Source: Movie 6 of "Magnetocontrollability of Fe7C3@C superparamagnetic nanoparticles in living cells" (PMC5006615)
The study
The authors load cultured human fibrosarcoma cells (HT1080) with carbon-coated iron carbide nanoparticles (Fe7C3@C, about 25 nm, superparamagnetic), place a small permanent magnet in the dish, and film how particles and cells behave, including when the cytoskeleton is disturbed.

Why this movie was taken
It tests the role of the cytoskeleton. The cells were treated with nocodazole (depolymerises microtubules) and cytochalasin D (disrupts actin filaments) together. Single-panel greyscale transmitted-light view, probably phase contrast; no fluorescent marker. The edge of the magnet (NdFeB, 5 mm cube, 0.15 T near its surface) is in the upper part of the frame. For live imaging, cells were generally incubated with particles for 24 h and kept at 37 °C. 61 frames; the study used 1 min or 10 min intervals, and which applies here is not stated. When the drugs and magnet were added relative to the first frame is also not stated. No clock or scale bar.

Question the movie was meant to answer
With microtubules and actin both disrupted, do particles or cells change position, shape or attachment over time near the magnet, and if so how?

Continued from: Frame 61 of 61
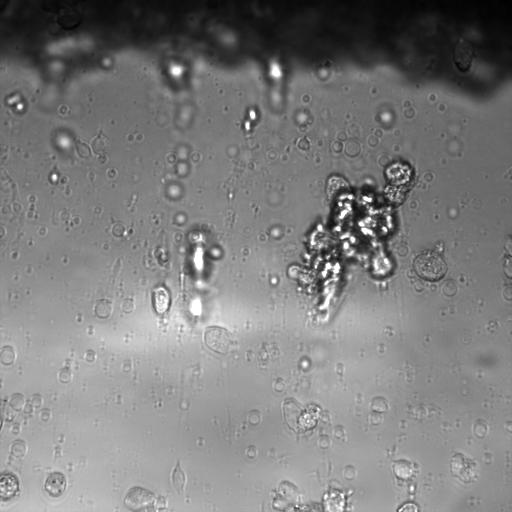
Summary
HT1080 cells, rounded and clumped from the start, came off the dish toward the magnet. Particle load probably supplied the pull, while remaining adhesions and cell–cell links resisted it. With 60 intervals, the movie lasts about 1 h at 1 min or 10 h at 10 min per frame; the interval is not stated.

In frames 1–12, raised, weakly held masses left quickly as sheets, strings and columns, and strong attachments stayed behind. From about frame 13, survivors mostly crept: rear anchors held while cell bodies narrowed into tethers. The right clump sheared over its attached base (17–33), paid out a column of upper cells (33–38), nearly stopped, and then lost the linked side arm (by 42). The left clump, the spindle and a pair of cells farther back all sped up gradually. The left clump escaped by frame 54; the pair jumped ahead as its rear thread parted (about 48); the spindle reached the magnet edge by 57. Some flat or rounded cells hardly moved throughout, so cells yielded according to attachment and probably particle load.

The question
Yes for cells: position, shape and attachment all changed. Clusters detached and moved magnet-ward (frames 2–12, 36–42, 46–54); attached cells stretched into tethers, some of which failed (9, 48, 54). For particles the answer is weak, because individual ones are not resolved. Dark spots in the flat tapered cell kept their places at first (frames 3–6), then edged magnet-ward largely with the cell as it stretched. Those in a fixed rounded cell rearranged without gathering at its magnet side (36–61).

The movie therefore answers the question partly. Stationary neighbours argue against stage drift or uniform flow, and small bodies drifting both ways late on (frames 54–61) argue against one steady local flow. In the study's film of heavily loaded cells near a magnet, whose caption mentions no drugs (Additional file 5), most cells stayed spread and attached. That fits a role for the cytoskeleton, but particle load and distance from the magnet may differ. Without matched untreated or magnet-free cells, this movie cannot show that cytoskeletal loss caused the yielding; poor health, crowding or heavy loading could contribute.

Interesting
1. Cell bodies fed long, thin tethers for many frames, and one ended as a beaded strand (frame 54). This could mean that membrane with little cortical support flows under load, then pearls and parts. In neutrophils, cytochalasin D lowers the force needed to pull a tether by about 40%, although actin can persist in some cells' tethers despite the drug (PMC8230032). The stretching is clear; the mechanism is moderately likely. A membrane dye, residual-actin staining and each drug alone would test it.

2. Cell–cell links often outlasted substrate adhesion, and clumps split between upper and lower layers (frames 26–42). Cadherins, or sticky debris from dying cells, could hold them. The layering is fairly certain, the cause unknown. Calcium chelation, cadherin blocking, DNase and viability dyes would separate these.

3. Two small bodies left one attached pair in turn and drifted magnet-ward (the first from frame 18, the second from about 29). The pull may tear off particle-rich fragments. Any relief for the parent was not enough: it crept from about frame 26 and later broke away. The first separation is clear, but the particle content is unproven. Labelled particles with a membrane dye, filmed with and without the magnet, would test it.

